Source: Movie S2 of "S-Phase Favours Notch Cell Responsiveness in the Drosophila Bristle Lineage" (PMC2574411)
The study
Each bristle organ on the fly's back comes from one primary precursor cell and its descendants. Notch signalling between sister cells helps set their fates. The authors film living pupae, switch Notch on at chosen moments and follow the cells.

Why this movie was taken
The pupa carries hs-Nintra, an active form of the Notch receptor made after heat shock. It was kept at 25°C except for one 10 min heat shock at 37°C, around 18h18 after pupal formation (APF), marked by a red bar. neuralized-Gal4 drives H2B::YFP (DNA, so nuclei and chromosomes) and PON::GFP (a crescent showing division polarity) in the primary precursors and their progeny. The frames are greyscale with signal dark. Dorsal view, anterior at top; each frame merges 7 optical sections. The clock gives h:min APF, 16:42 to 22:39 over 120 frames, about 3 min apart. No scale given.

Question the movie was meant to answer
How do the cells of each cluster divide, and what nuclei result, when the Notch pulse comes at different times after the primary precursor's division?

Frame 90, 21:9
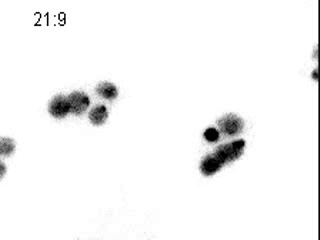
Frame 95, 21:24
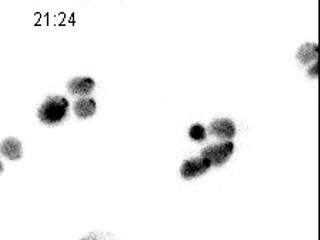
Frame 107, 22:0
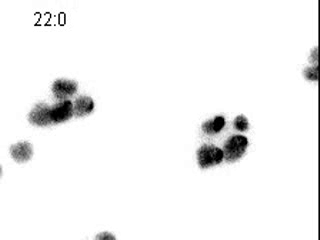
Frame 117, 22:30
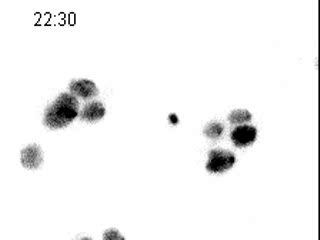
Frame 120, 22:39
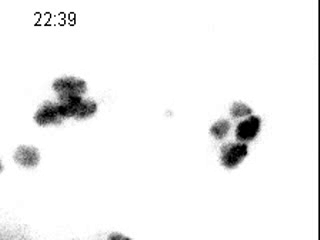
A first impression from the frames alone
The nucleus departs in a rapid burst, stops between organs and fades almost in place. Seen: the nucleus is still touching the pIIIb daughters at 22:18, lies several of its own diameters away by 22:27, then barely changes position at 22:30 and 22:39 while its signal almost vanishes. Known: this cell migrates and dies in small bristles. Inference: a fast transfer followed by arrest and signal loss fits capture and degradation by a phagocyte better than steady self-driven migration, but sinking below the imaged sections would also fade it. The faint remnant at 22:39 is too weak to interpret.

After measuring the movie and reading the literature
Dying glial nucleus leaves its organ, then fades
In one fly bristle organ the condensed nucleus of the dying glial cell leaves its cluster and, about 10 minutes later, dims to near nothing within 6 minutes; the paper already marks this cell as dying, and the film cannot tell destruction from sinking out of view.

What cannot be tested comes first. The movie has no depth, phagocyte, caspase or pH information, so what ends this nucleus's signal stays undecided.

Each small bristle organ makes a glial cell that usually dies soon after birth. In the right-hand organ, which developed normally, this cell is a small, very dark nucleus, and the paper arrowheads it as apoptotic at 22h24.

The observation holds for this one cell. Relative to its organ, the nucleus moves left from 22:06, pauses at 22:18-22:21, then covers 21.6 and 15.2 px in two 3 min intervals. The first exit step stands out in every reference frame. The second does not: against the left organ it is 13.7 px, with an earlier step of 14.0. From 22:27 it slows to 2.7-9.1 px per step, near resting-nucleus jitter, though its distance from its organ still grows from about 61 to 70 px. Its signal holds near 20,000 until 22:33, then falls to 10,500 and 1,700 within 6 min, while both organs keep their brightness. So it is neither bleaching nor global refocus. It still touches its neighbour at 22:21, and the exit is the fast end of a longer traverse.

Exit followed by fading occurs in 3 of 3 departing nuclei that I followed, two of them in one organ of Movie S1, without hs-Nintra. Near-arrest before fading occurs in only 1 of 3.

The reasoning from stop and fade to a phagocyte is therefore weak. During the focus loss at 17:21-17:27, living nuclei dimmed several-fold without spreading and recovered. In Movie S1, 2 of 5 nuclei of one organ vanished and returned. One of these, labelled glial, then left and faded, yet a Repo-positive glial nucleus lies apart from that organ after fixation. That it is the same cell is my inference. Against sinking, those dimmings also touched other nuclei, whereas here only the corpse dims, and the fixed right organ shows just four labelled cells.

No body surrounds this corpse at high contrast, but an unlabelled phagocyte could be invisible. In Movie S1 an unidentified textured body lies beside 1 of 2 fading nuclei. I put sinking at about 50% and capture at 35% as the main cause of the last fade; they could act together.

The death, and the nucleus standing away from its organ, are in the source paper. The nearest other paper opened, PMC2715135, gives the time of death and identifies the cell by the same condensed nucleus. The dedicated 2003 study could not be opened. What is left is a track and a fade time from one cell, with no cause shown. Interest is low.

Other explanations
(1) Capture and quenching or degradation by a phagocyte, about 35%. For: condensed nucleus, fast exit, slowing, local fade; in Movie S1, 1 of 2 fading nuclei (25:24-25:30) lies beside a faint, large, textured moving body. Against: no such body around the corpse in Movie S2 (0 of 1 cell), although an unlabelled phagocyte need not be visible; the bodies are unidentified (haemocyte, fat body cell or autofluorescence); slowing is not specific to capture. (2) Spontaneous nuclear breakdown without engulfment, about 10%. Against: no fragments seen. (3) Self-driven migration of a surviving glial cell that sinks, about 5%. For: Repo-positive glia apart from the organ in Fig. 2B frame 12. Against: bright shrinking nucleus, the paper's apoptosis label. (4) Bleaching, display or splice: excluded by stable neighbours and a track followed in every frame. Figures are for the main cause of the last 6 min of fading; sinking and capture can act together.

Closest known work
Nearest opened besides the source: PMC2715135 (passages read), same cell type, reporters and tissue; states that the glial cell dies at 21-24 h APF and identifies it by small, bright, condensed YFP staining; exit, speed and clearance not described in the passages read. Source PMC2574411 (opened): this very nucleus, marked apoptotic away from its cluster at 22h24. Left as new: a step-by-step track and a fade time for one cell, without a cause. Fichelson & Gho 2003, 'The glial cell undergoes apoptosis in the microchaete lineage of Drosophila': cited in PMC2715135, not found by search, not opened; it may already describe exit and clearance. Opened without a relevant match: PMC5742343, PMC2885982, PMC2824816 (reference list only). PMC10958205, PMC3863427, PMC6101747: openings seen in searches only.

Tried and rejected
Halo search at high contrast: nothing near the corpse (the gain in a check worked the wrong way and does not count). No visible phagocyte was available in this movie as a positive control, so this negative is weak. Global bleaching or refocus: neighbours stable. Lack of broadening as evidence for degradation: rejected, because focus loss in this movie gives none either. Tracking the pIIIb daughter as a step control failed by jumping to a brighter nucleus; isolated nucleus and organ shift used instead. 'Both exit steps exceed all earlier ones' holds only relative to the right organ or raw, narrowly, and fails relative to the left organ. No micrometre conversion: no trustworthy scale. A heat-shock link is unsupported: Movie S1 lacks hs-Nintra and shows the same. Cannot be run here: depth stacks, phagocyte label, caspase or acid-stable reporter.

